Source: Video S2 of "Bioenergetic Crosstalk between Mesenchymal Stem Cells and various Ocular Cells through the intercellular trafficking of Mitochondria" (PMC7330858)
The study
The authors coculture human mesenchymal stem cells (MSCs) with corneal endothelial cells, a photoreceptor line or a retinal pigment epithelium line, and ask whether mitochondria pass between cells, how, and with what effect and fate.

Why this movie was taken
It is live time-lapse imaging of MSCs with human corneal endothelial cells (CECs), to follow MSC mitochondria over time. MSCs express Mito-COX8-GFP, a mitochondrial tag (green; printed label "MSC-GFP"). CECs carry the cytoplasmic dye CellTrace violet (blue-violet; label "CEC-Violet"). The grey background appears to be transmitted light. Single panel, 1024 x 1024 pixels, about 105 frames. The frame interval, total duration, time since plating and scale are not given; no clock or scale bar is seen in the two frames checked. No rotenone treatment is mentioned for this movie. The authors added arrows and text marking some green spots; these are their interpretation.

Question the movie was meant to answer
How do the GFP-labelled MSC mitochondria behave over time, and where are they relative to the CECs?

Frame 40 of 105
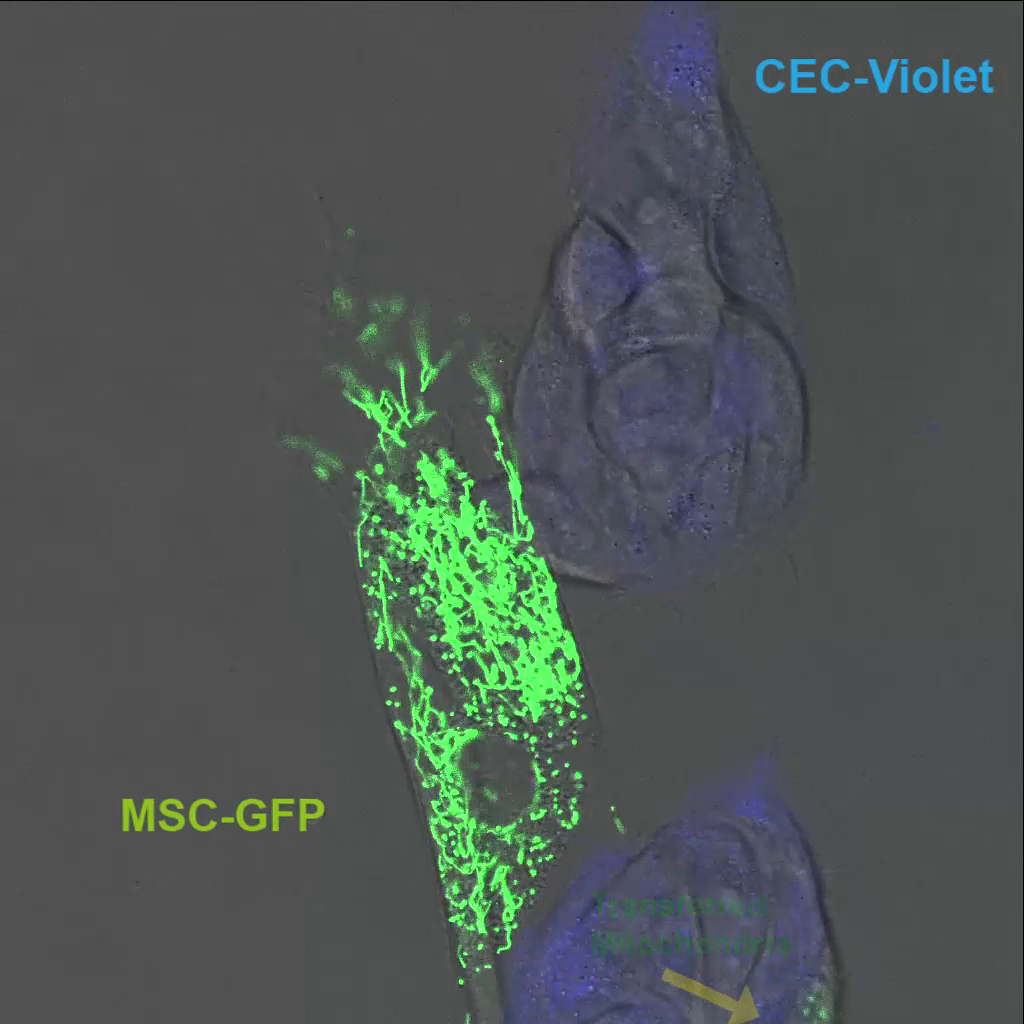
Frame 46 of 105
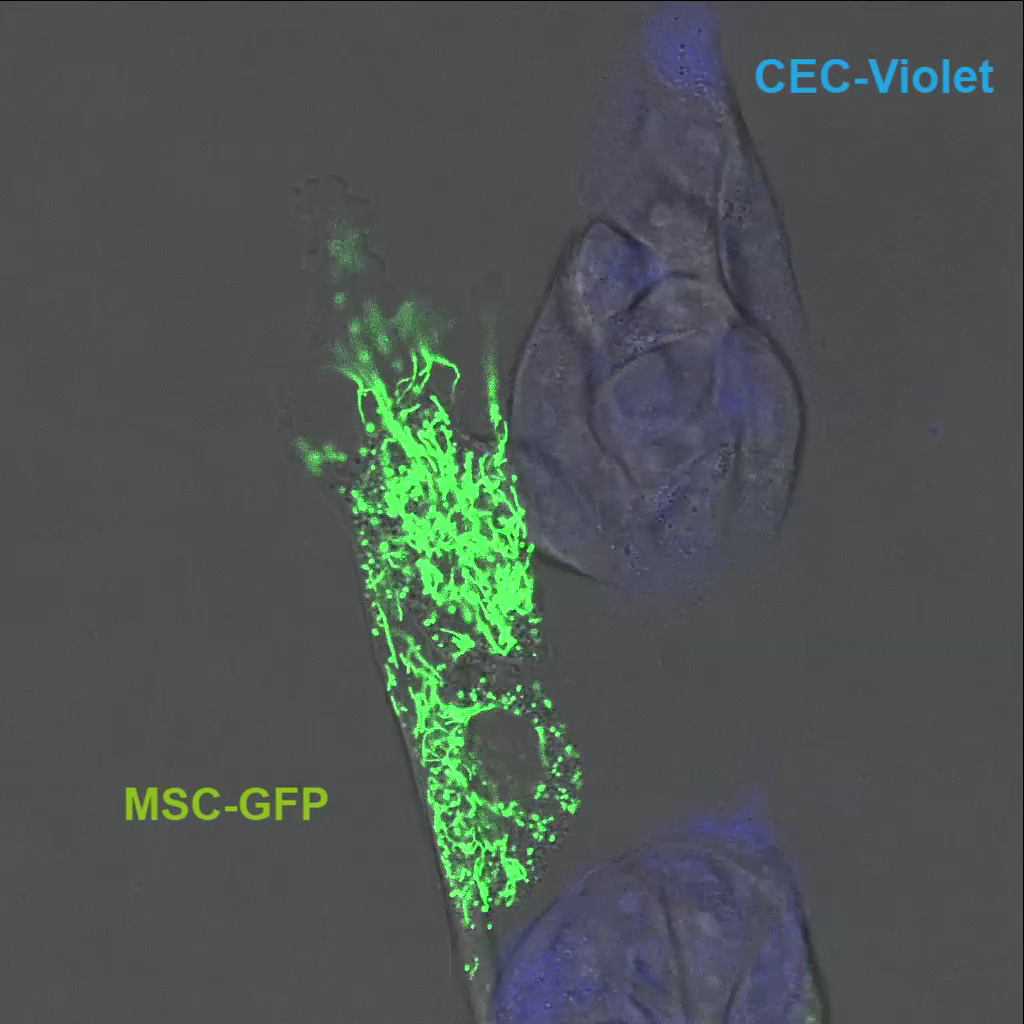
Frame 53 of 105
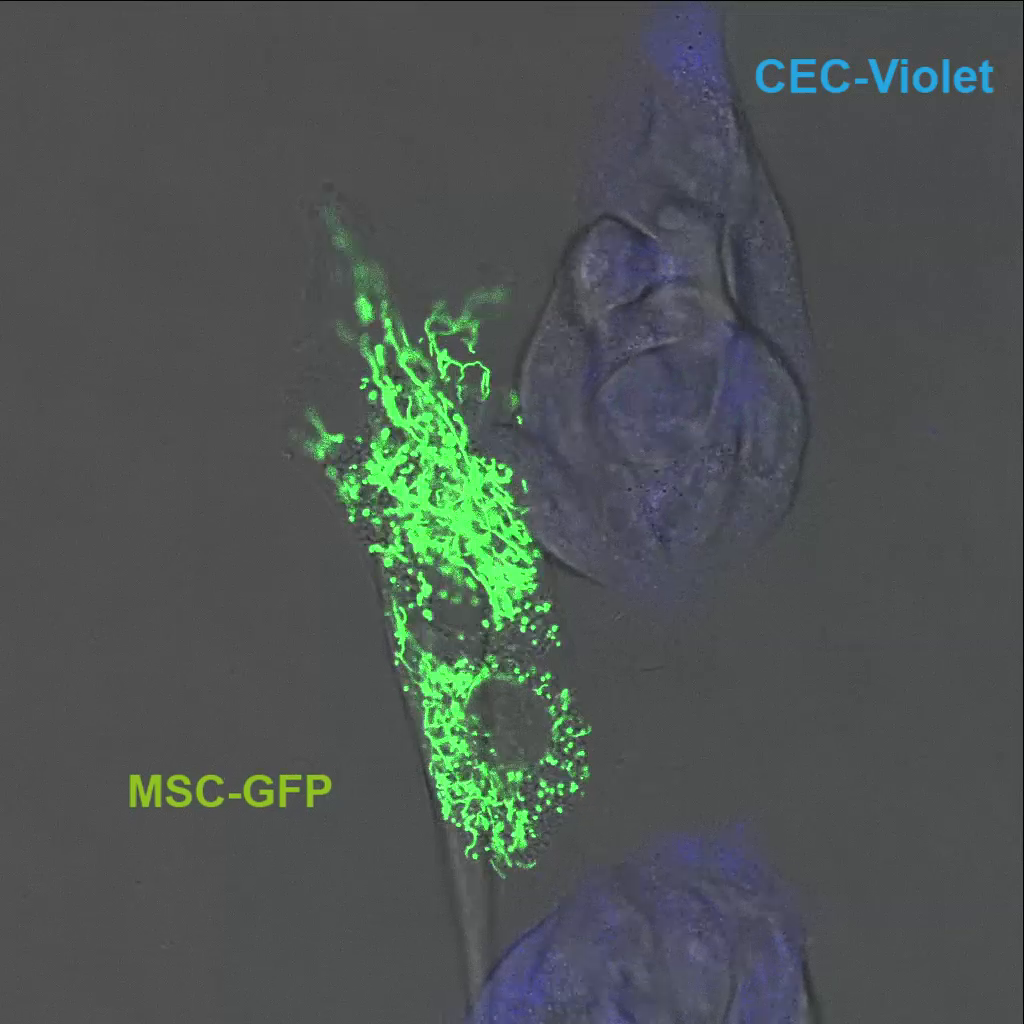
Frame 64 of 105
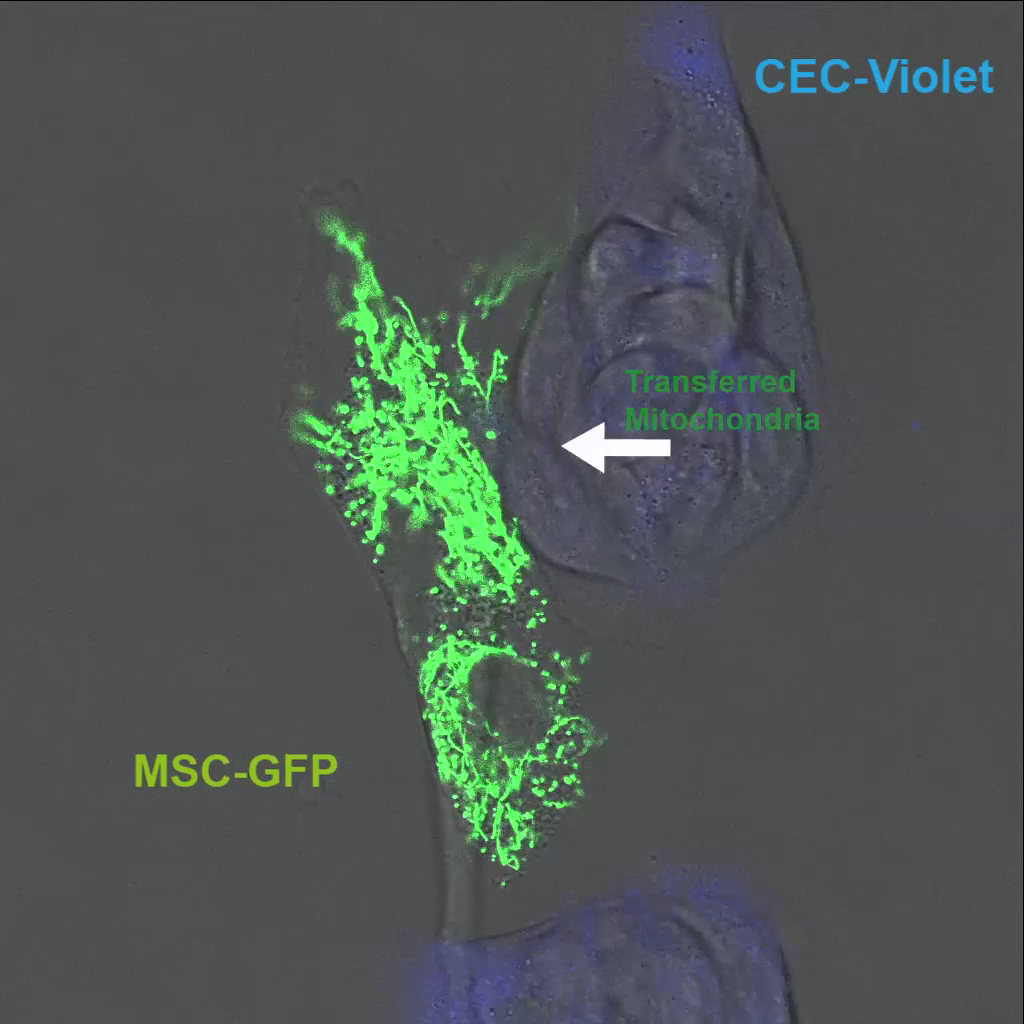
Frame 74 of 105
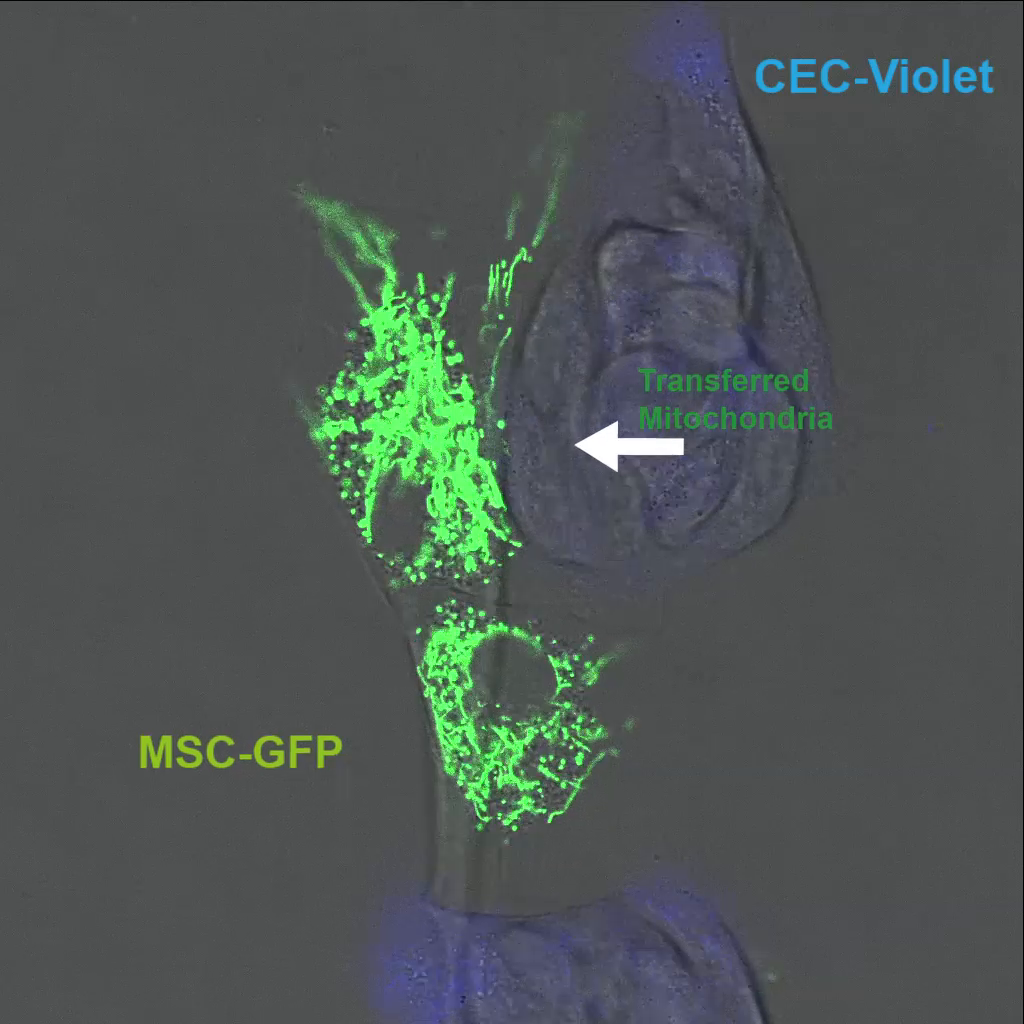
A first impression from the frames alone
A border tubule breaks into beads as a CellTrace-tinted CEC margin arrives, and a punctum then appears in that margin. Frames: the border tubule thins and beads (48-54), CellTrace fills the wedge (about 52-57), the beads vanish, and a hazy spot at 57 is a sharp punctum by 60. Inference: the CEC may take the MSC material actively, by engulfing or nibbling a thin MSC edge, rather than receiving it through an MSC nanotube. Trogocytosis between touching cells is known elsewhere. The crossing itself is not seen, and material already present could have risen into focus.

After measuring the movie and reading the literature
Mitochondrial bead near a cell edge, origin unseen
At one contact, a thin stem-cell mitochondrion shrinks to beads, corneal-cell dye appears in the gap and a green dot sharpens there, but the dot appears apart from the beads where the two cells already overlap, so the movie does not show the corneal cell biting it off.

The test this idea needs, depth imaging with an MSC membrane marker, cannot be run on this movie, and there is one contact (1 of 1). The position test came out against it.

Mitochondria from a mesenchymal stem cell (MSC) are said to pass into corneal endothelial cells (CECs). The first reader saw an MSC tubule break into beads as a dyed CEC margin came in, then a green dot in that margin, and suggested that the CEC bit it off.

The sequence is partly real. The tubule is continuous until about frame 49, gapped by 50-51, beads at 53-56 and gone at 57. Violet in the notch rises from background (B-R 0-4) to the CEC level (14) between 52 and 54 while controls stay flat. A hazy spot appears at 57 and is sharp by 60.

Three facts weaken the reading. First, the CEC did not newly arrive: its lobe overlaps the MSC in sampled frames from 8, and its edge crosses the notch in 46-51. Second, the beads end at (516,431) and the spot begins at (485,441), a 32 px step toward the MSC in one frame, against 1-6 px per frame in 57-69. Third, the notch carries both green haze and violet, and in 7 of 7 measured frames from 72 to 81 the spot lies on the boundary. Only by 87-92 (6 of 6 measured frames) is it flanked by CEC signal; both puncta then move off with the CEC. That supports the authors' label, though inside and on top cannot be told apart.

Against my focus explanation: no precursor at the site in 9 of 9 frames before 57, and dye at CEC level beside the spot from its first frame. For it, weakly: a green spot far from any MSC shows at 87, is lost for ten frames and returns. I favour MSC mitochondria in a standing overlap coming into focus and later being carried off (about 50%); MSC shedding (about 20%) and CEC nibbling (about 15%) remain open.

The authors mark this punctum but say only 'streaming toward the CECs' and that the route was not apparent. Their nanotube case rests on other images. Cytochalasin was given to both partners. Uptake of a neighbour's cytoplasm is known in HUVEC. No other movie of the paper shows such a contact. Z-stacks with a membrane marker, and actin blockade in CECs only, would decide it.

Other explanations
1) CEC engulfs or nibbles a thin MSC edge (about 15%). For: dye fills the notch as the tubule is lost; dye at CEC level beside the spot from 57; both puncta later carried by the CEC; no precursor in 9 of 9 frames. Against: overlap was already there; spot displaced 32 px from the beads toward the MSC; spot still on the boundary in 7 of 7 measured frames 72-81; no cup seen; n = 1 contact.
2) MSC leaves a fragment as it retracts, which sticks to or is later taken up by the CEC (about 20%). For: puncta are clear of MSC signal only as its body withdraws at about 83-92. Against: not separable from rival 1 without membrane labels.
3) Nanotube transfer, the authors' general conclusion (about 5%). For: fixed-cell images. Against: no tube seen at this broad contact.
4) Spot already inside the CEC before 52 and only focused at 57 (about 5%). For: lobe edge passed near this site in 46-51. Against: no precursor detected.
Remainder (about 5%): other. The authors' arrow overlay does not make the spot: it stays well to the right.

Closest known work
Nearest opened: PMC3946293: adjacent endothelial cells pull in neighbour junction material with cytosol, driven by actomyosin and Rac1, in time-lapse. Same: contact uptake of a neighbour's cytoplasm. Differs: HUVEC, no mitochondria in the passages returned. What would be new is only the MSC-CEC pair and mitochondrial cargo, and this movie does not show it.
PMC7330858 (source, opened): same cells and same marked punctum; favours nanotubes; no analysis of this contact.
PMC11549930 (opened): corneal epithelial cells and neurons; engulfment of released mitochondria proposed, though inhibiting phagocytosis enhanced transfer. No MSC.
PMC13725560 (opened): review of contact, vesicle and free-release routes; warns that donor signal is not proof of intact transfer.
PMC6781437 (abstract only): Eph/ephrin trogocytosis via Gulp1; membrane patches.
PMC5260876 (abstract only): MSC to corneal epithelial cells via nanotubes.

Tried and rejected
Linking beads to punctum by tracking fails: a 32 px jump toward the MSC between 56 and 57. Dye alone as proof the punctum is inside the CEC: rejected, since green haze and violet coexist in the notch. Chroma is compressed, so dye edges are good to about 10 px. Same sequence in S1, S3-S6: none has a live MSC-CEC contact in sampled frames. First brightness script failed on an import, rerun in a check. Automatic tracking lost puncta when they merged with MSC signal; a few positions in a check were read by eye from a check, and its entries from 97 on follow the second punctum. Not run: a plane-wide focus measure; counting CEC spreading against new puncta across contacts (only one usable contact).

